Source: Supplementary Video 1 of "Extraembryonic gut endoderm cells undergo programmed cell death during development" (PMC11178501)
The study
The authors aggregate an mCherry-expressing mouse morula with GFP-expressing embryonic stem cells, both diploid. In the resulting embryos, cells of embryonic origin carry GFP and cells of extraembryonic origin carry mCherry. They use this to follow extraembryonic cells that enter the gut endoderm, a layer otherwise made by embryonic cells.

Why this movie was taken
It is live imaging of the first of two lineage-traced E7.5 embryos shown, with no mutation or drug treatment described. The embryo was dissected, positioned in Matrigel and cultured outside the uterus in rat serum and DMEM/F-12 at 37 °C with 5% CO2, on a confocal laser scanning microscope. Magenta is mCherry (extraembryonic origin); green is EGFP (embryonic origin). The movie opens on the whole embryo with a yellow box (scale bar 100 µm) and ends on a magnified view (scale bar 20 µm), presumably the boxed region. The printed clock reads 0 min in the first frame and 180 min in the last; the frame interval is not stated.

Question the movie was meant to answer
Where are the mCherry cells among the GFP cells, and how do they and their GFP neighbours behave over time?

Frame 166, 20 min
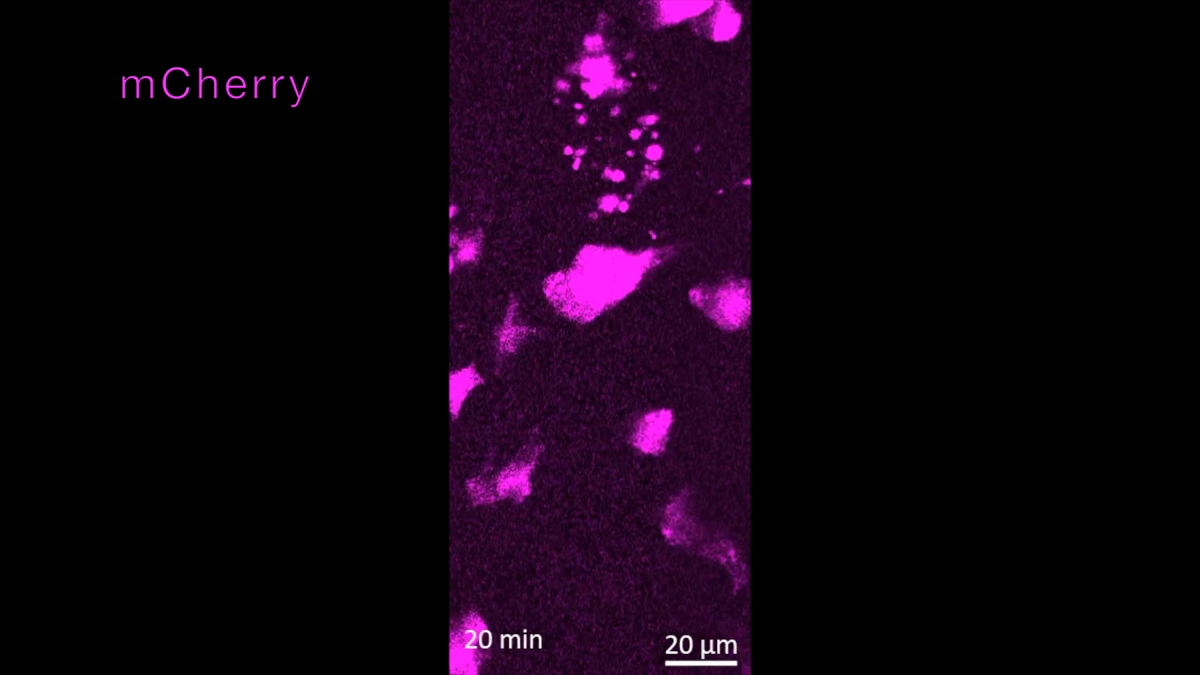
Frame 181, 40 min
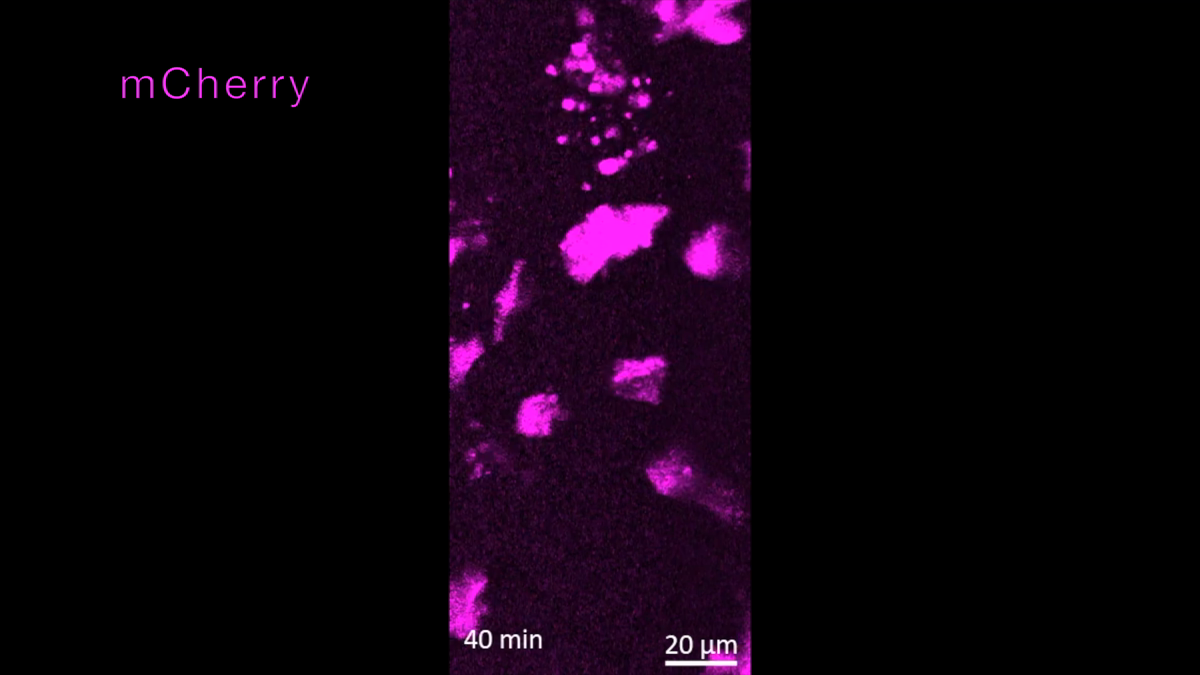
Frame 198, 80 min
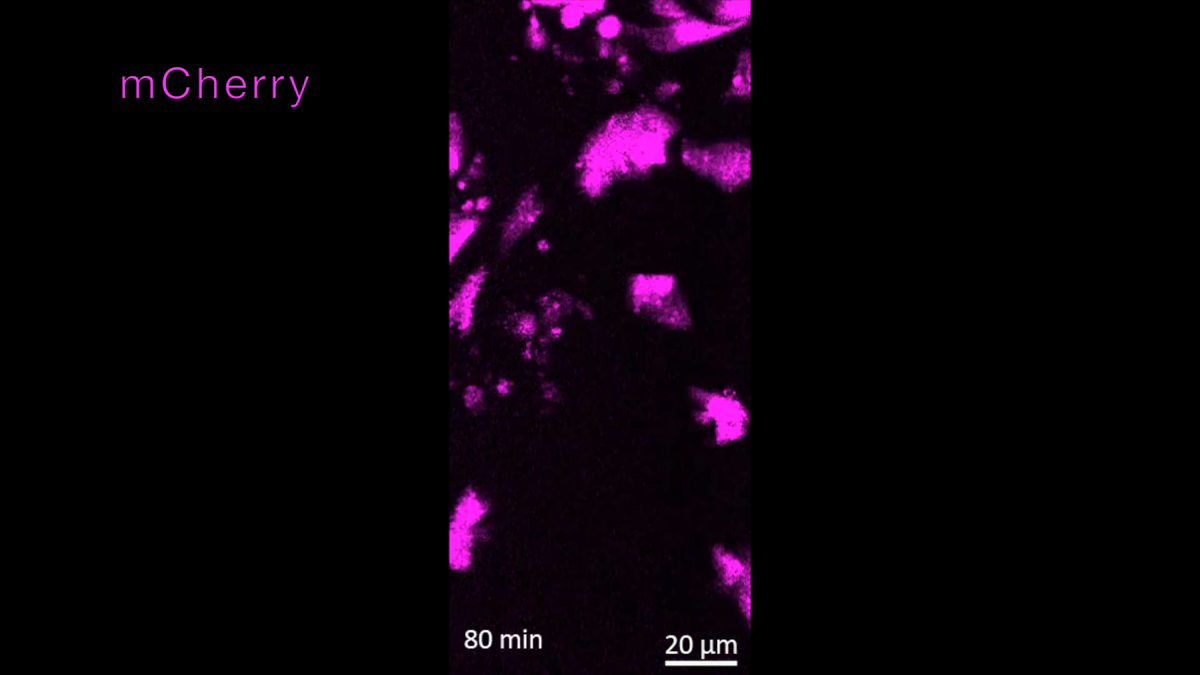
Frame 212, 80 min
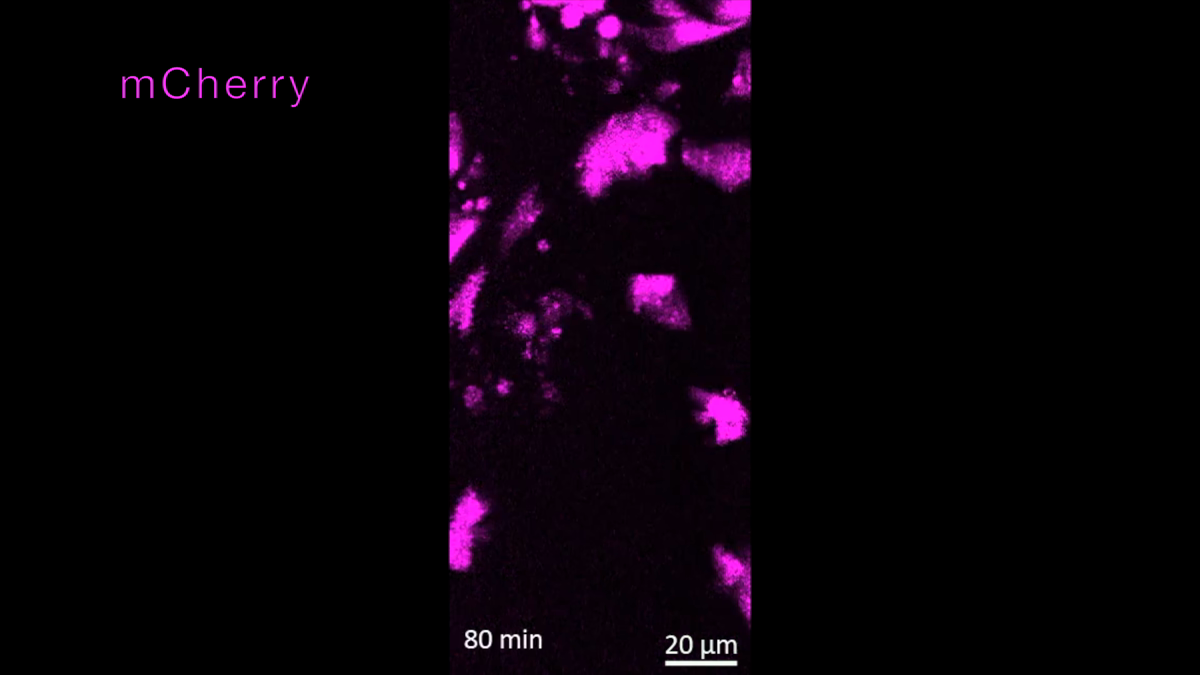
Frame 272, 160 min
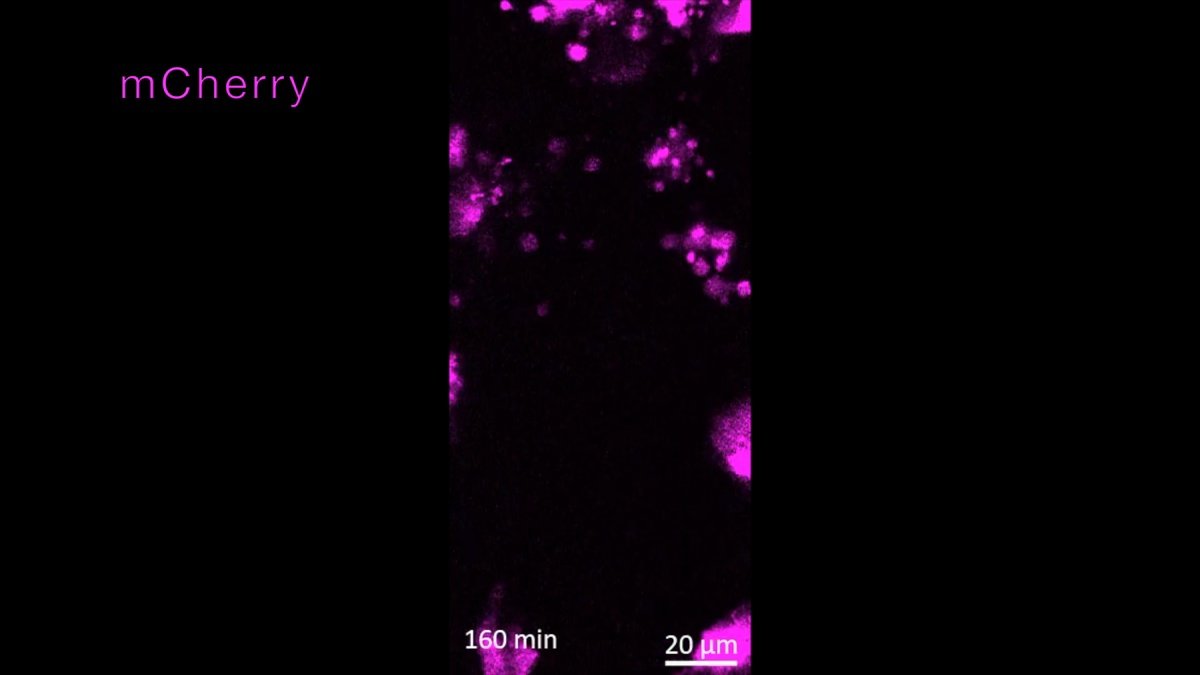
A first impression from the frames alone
Probable deaths occur in adjacent pairs, with the rear cell breaking up first each time. Frames: two flank mCherry cells lie side by side at 0-20 min. Faint grains mark the rear position by 40 min, and the front cell blebs at 60 min and is dispersed by 80 min. Near the midline, the rear star-shaped cell is fragmented at 100 min, and the angular cell just ahead of it rounds up at 100 min, blebs at 120-140 min and is a cluster by 160 min. Other mCherry cells nearby stay whole. Inference: death could be coordinated between sister cells with a shared clock, spread from a dying cell to its mCherry neighbour, or follow a local stress. Two pairs could easily be chance, and the first flank death was not seen directly.

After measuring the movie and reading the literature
Two neighbouring pairs of deaths, link unproven
In one boxed patch of one mouse embryo, four extraembryonic cells break up as two neighbouring pairs, rear cell first both times, but a second embryo shows a death whose near neighbour survives, so neither linked death nor chance can be settled from these movies.

What cannot be tested here comes first: lineage, cause of death and an embryo-wide death rate. The claim is limited to four cells, two pairs, in one box of one embryo.

Extraembryonic cells in the E7.5 mouse gut endoderm die and fragment; that is the source paper's result. The four described deaths are in the pixels, sampled every 20 min. On the flank the rear cell is whole at 0 min, a dim lobe at 20 min and six small grains at 40 min; its front neighbour is compact at 40 min, blebbed at 60 min and in pieces at 80 min. The wider view shows no grains there at 20 min, so they are probably the rear cell. Near the midline the star cell is clustered at 100 min, while the angular cell ahead is one rounded body and breaks up by 160 min. These two are (i) and (ii) in Fig. 2b. The flank cells are 10-23 µm apart, the midline cells 25-35 µm.

Clustering is the evidence against chance. The four deaths lie closer together than random picks from the listed cells, p = 0.012 with 12 cells and 0.133 with 6. Confining the shuffle to the rear of the box, where they all lie, leaves p = 0.019-0.067. The tests are post hoc, with hand positions, in a box the authors chose. The order adds nothing: rear-first twice has chance 1/4 and such short delays 1/3.

Near neighbours disagree. Counting timed deaths with a listed neighbour within 30 µm, the neighbour later died in 2 of 3, both in this box. In the third, in Video 2, it stayed whole to 180 min. Three of three cells within 30 µm of an older debris patch in Video 1 also survived, though that death was not timed. Video 3 is a weak test: one death, with the two surviving spindle cells 46-47 µm away at the start. A death therefore does not always take its neighbour with it; an occasional effect stays open.

My inference is that independent deaths in a death-rich region are the likeliest account, about 60%. A sister clock or local cue remains possible at about 15% each. The nearest paper is the source itself, which prints the midline pair without remarking on its order. Correlated sister death and apoptosis-induced apoptosis are known in other systems. I found no report of pairing for these cells in the passages and searches made. Faster imaging with lineage records in several embryos would decide.

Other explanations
Sisters with a shared clock, about 15%: lags of about 20 and 40 min fit, and sister death times correlate in another system. No division of either pair is seen; lineage untested. The surviving neighbours do not argue against this, because their lineage is unknown.
Local stress or regional cue, about 15%: a fold forms across the box. It would explain clustering without pair signalling. The crude rear-of-box shuffle left the clustering in place, but a finer cue is untested.
Spread from a dying cell to its mCherry neighbour, about 6%: the neighbour died in 2 of 3 timed cases and survived in 1 of 3; 3 of 3 cells around the older debris patch also survived. An obligatory effect is excluded by Video 2, an occasional one is not.
Artefact (focus, identity, old debris), about 4%: cells become several bright dots, and two are the paper's own examples. Most possible for the flank rear cell.

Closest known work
Nearest: PMC11178501 (opened; source). Same movie, same deaths, same midline pair. Left as new: the second pair, the rear-first order, and a post hoc clustering that is not tested there.
PMC6299096 (opened): sister times to death correlate (rho about 0.64, 93 pairs) in cisplatin-treated colon cancer cells and not because of proximity. Same idea as the shared clock; different cells and trigger, lineages known.
PMC3779319 (opened): apoptosis-induced apoptosis through Eiger/TNF in fly wing disc, and TNF-alpha needed for coordinated mouse hair-follicle death. Same idea as spread; different tissue, tested by experiment.
PMC8590049 (abstract only): stressed cells protect neighbours through FGF2, the opposite direction.
PMC5932021 (abstract only): p53/mTOR cell competition in early mouse embryo; no pairing in the abstract.

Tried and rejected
Old or out-of-focus debris as the flank rear death: not favoured. Obligatory spread to every near neighbour: rejected by 1 of 1 neighbour in Video 2. Rear-first as a rule: chance 1/4. Regional position within the box as the whole explanation of clustering: not supported, the rear-of-box shuffle still gives p 0.019-0.067.
Corrected on rechecking: Video 3 spindle cells are 46-47 µm from the dying cell at 0 min and about 36-41 µm from its remains at 20 min (scale 7.05 px/µm, positions), not about 30 µm, so Video 3 no longer counts as a close test. Around the debris patch 3 cells, not 4, lie within 30 µm at 0 min; one of them is 41 µm away by 180 min.
Failed runs: a check (import error); a check stopped before the control cells and the permutation, and only the permutation was redone. A body at the right edge 23 µm from the star cell at 0 min could not be separated from its tail and was not used as a survivor. No embryo-wide death count was made.

